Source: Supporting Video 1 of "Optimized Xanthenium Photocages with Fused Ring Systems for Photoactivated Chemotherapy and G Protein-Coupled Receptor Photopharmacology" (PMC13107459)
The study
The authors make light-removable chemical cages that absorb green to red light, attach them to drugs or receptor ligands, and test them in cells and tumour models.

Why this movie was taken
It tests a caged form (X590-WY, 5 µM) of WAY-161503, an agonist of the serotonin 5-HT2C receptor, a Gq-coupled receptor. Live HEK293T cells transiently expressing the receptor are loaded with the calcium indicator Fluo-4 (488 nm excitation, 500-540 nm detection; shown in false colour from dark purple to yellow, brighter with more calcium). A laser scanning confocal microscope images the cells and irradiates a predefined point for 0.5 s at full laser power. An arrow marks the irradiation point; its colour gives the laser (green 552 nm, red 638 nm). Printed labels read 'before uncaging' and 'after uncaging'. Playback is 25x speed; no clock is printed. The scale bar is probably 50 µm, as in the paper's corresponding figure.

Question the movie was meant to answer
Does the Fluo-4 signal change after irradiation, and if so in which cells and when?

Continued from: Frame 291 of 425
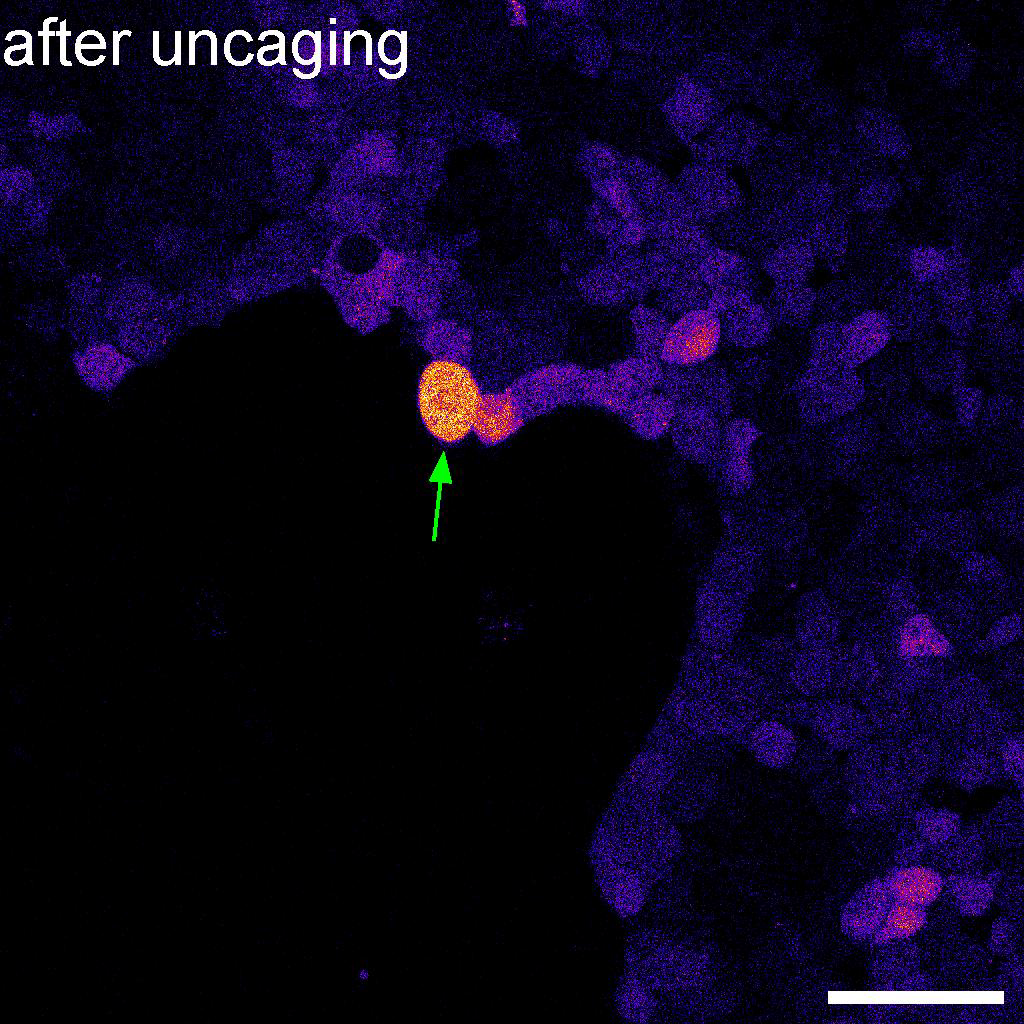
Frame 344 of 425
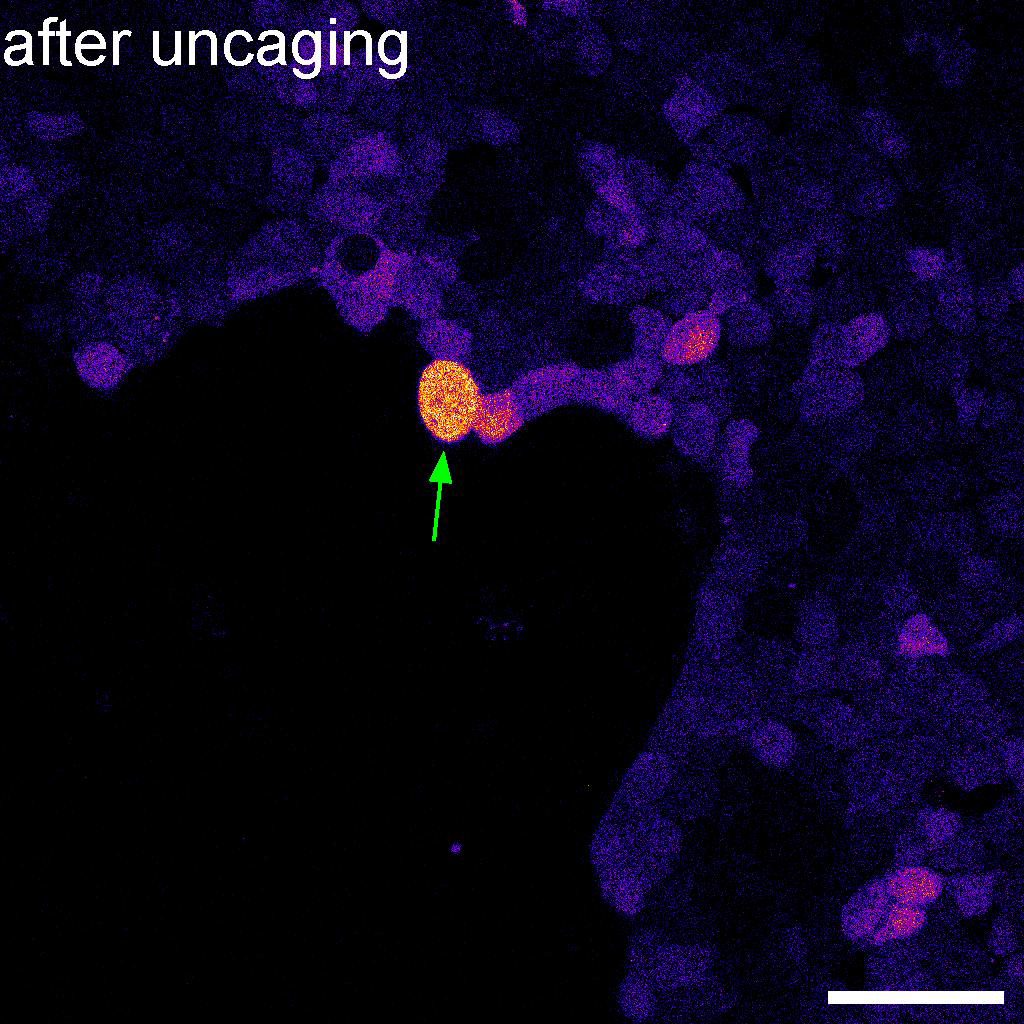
The system shows no clear new calcium event. The irradiated cell keeps its Fluo-4 plateau, its neighbour stays at its own lower level, and no cell elsewhere fires a transient beyond flicker. The cell that fired twice in the cluster beyond the gap edge is quiet, as is the one that spiked near the distant bright cell. Neither shows the regular, repetitive oscillations that lasting Gq stimulation can produce in other cells, so continued activation by dispersed agonist is not evident there, though irregular activity remains possible. The dim cell across the gap keeps its raised signal.

The distant bright cells hold their signal to within a few percent, so dye bleaching or leakage is not visibly eroding the readout. The target's steady level therefore probably reflects a maintained balance of calcium entry and removal, unless Fluo-4 is near saturation. The neighbour was bright before the pulse, but it remains at nearly twice that level, so its lasting elevation also follows the pulse. Only a matched pulse without caged compound, or on cells lacking 5-HT2C, would separate signalling from a stable light-induced leak.

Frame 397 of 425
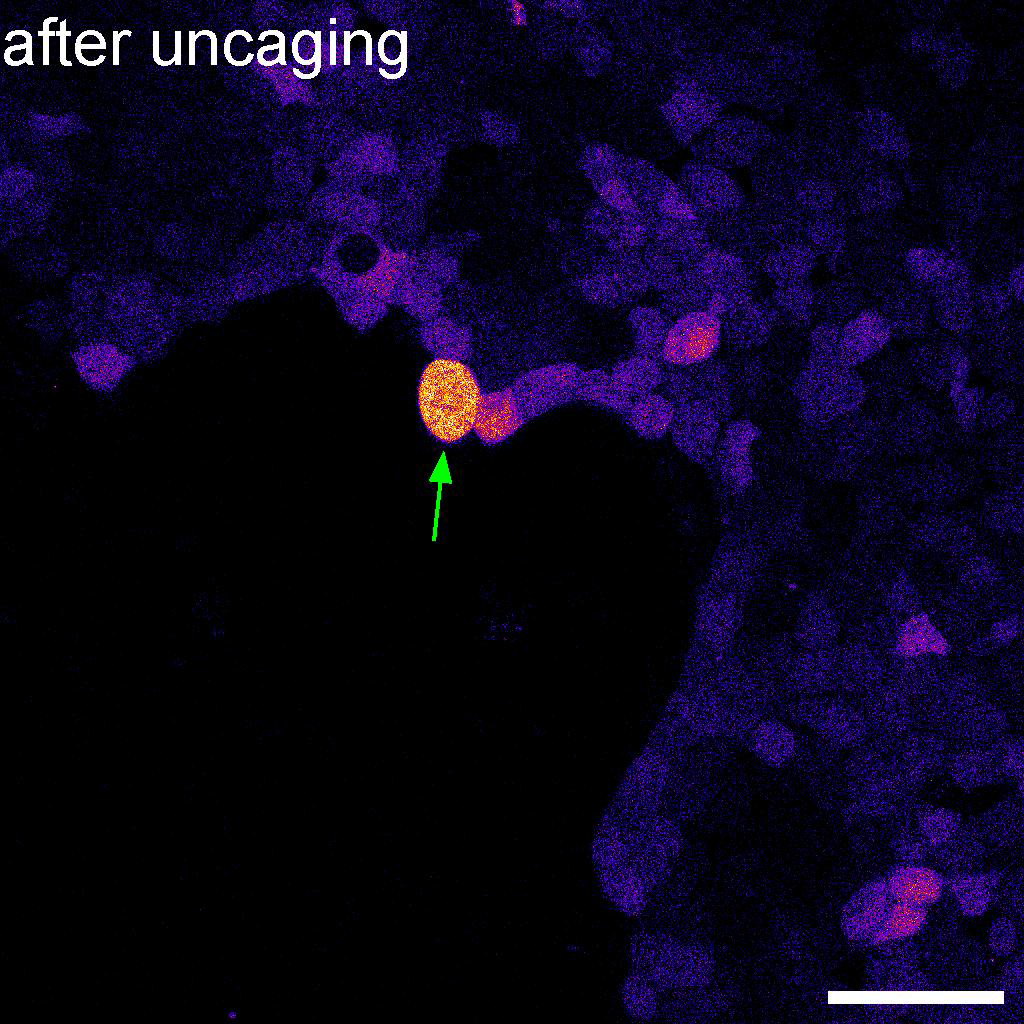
The irradiated cell is still holding its calcium plateau late in the movie: its Fluo-4 signal stays high without a clear step up or down. Its neighbour now slips by less than a tenth but remains far above its resting level, so its calcium removal may be slowly gaining on supply. Diffusion should long since have diluted the agonist freed by the 0.5 s pulse. The target's persistence therefore probably depends on something retained at the cell, such as bound agonist, ongoing store-operated entry, or a small stable light-induced leak.

Elsewhere, three cells brighten separately. A narrow cell well beyond the distant bright cell about doubles, then begins to fade. A cell deep in the sheet on the opposite side climbs slowly to about twice its level. The twice-active cell in the cluster beyond the gap edge starts a third, weak rise. These are real changes in single cells, but they are dim, scattered about 85 to 145 µm from the target and not passed to neighbours, so they look more like spontaneous calcium activity than a wave leaving the target. The strong lasting response remains confined to the irradiated cell and its neighbour, which supports local action of the pulse without identifying the mechanism.

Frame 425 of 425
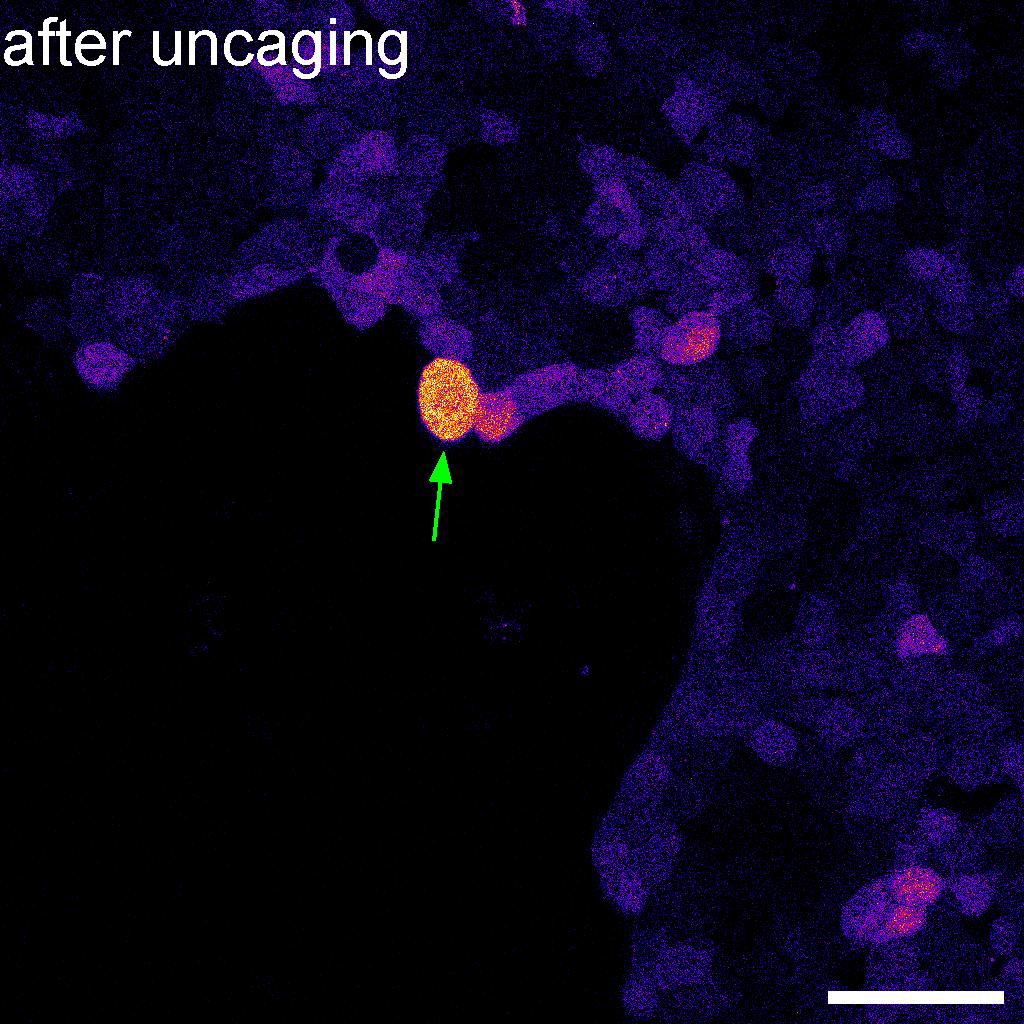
The movie ends with the irradiated cell still unable to bring its calcium back down: its Fluo-4 signal stays on the plateau. Its neighbour sags slightly further but stays well above its resting level, and both keep intact outlines. The narrow cell beyond the distant bright cell returns nearly to baseline, completing a transient, and the third weak rise in the cluster beyond the gap edge fades as well. The cell deep in the sheet on the opposite side stays at about twice its earlier level. These separate fates suggest independent activity in each cell.

The Fluo-4 signal therefore does change after the pulse. It rises first and most in the target, about tenfold on this display, then within a few frames in its neighbour, which nearly doubles, and briefly in a cell farther along the gap edge. The later scattered transients cannot be tied to the pulse. That order and locality fit WAY-161503 freed at the target acting through 5-HT2C and Gq, probably with calcium entry sustaining the plateau. However, the strongest response sits in the cell that took the light, so a stable light-induced leak remains possible without a control lacking cage or receptor.

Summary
HEK293T cells keep cytosolic calcium low by pumping it out and into the endoplasmic reticulum. Active 5-HT2C receptor is known to signal through Gq, phospholipase C-β and IP3 to release that store, which Fluo-4 reports. With no printed clock, times are given as frames.

Before the pulse, most cells hold steady, the caged agonist causes no general response, and two cells fade as if ending spontaneous activity. At frame 26, the first view after uncaging, the target is about a third brighter. It reaches six times its resting signal by frame 49, slows by 79, and holds a roughly tenfold plateau from about frame 100 to 425. Its already bright neighbour starts at about frame 28, nearly doubles by 79, peaks near 270 and sags slightly by the end. A cell about 40 µm along the gap edge starts at about frame 31, peaks near 51 and recovers by about 105. Most of the sheet stays dim, but scattered distant cells change later, one of them three times (near frames 81, 207 and 400). Freed WAY-161503 probably starts the local response, and calcium entry probably sustains it, though a light-induced leak could do the same in the target.

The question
Yes, the Fluo-4 signal changes after irradiation. The target responds first and most (onset frame 26, plateau to 425), its neighbour second (onset about frame 28, lasting to the end), and one gap-edge cell third and briefly (about frames 31-105). The later distant changes cannot be tied to the pulse, since some cells were already active before it.

The movie answers clearly whether, where and in what order the signal changes, but only partly when, because the frames carry no clock. It does not show that the freed agonist is the cause. That needs the same pulse without caged compound, on receptor-negative cells, or with a 5-HT2C antagonist.

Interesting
1. The target never recovers or oscillates, while distant cells clear their spikes. This could mean lasting store-operated entry, retained agonist or a stable leak. The plateau is certain, its cause is not. In two of the paper's companion movies, cells at the irradiation points lose half or more of their rise within 120-150 frames, so a pulse need not lock a cell at high calcium; compound and playback may differ, though. Removing external calcium, blocking Orai channels or adding a 5-HT2C antagonist mid-plateau would separate these, and a lower-affinity indicator would test for Fluo-4 saturation.

2. The cell touching the target on its other side stays dim, while the neighbour and a more distant edge cell respond. Uneven receptor expression is a plausible cause, with moderate confidence. A fluorescently tagged receptor, followed by bath agonist, would show whether silent cells lack receptor or received too little drug.

3. Between frames 79 and 425 the target widens along the gap edge by about 7%, roughly 1 µm if the bar is 50 µm, while its other dimension does not grow and its signal is near plateau. Mild swelling from membrane injury could cause this, but a shape change or slow movement into the sheet fits as well, so confidence is low. A volume dye with z-stacks and a membrane-impermeant dye such as propidium iodide would test this.

4. One cell about 85 µm away rises three times, twice weakly and once about fourfold. Residual agonist or spontaneous activity could drive it, with low confidence either way. A longer recording before the pulse would give the spontaneous rate.

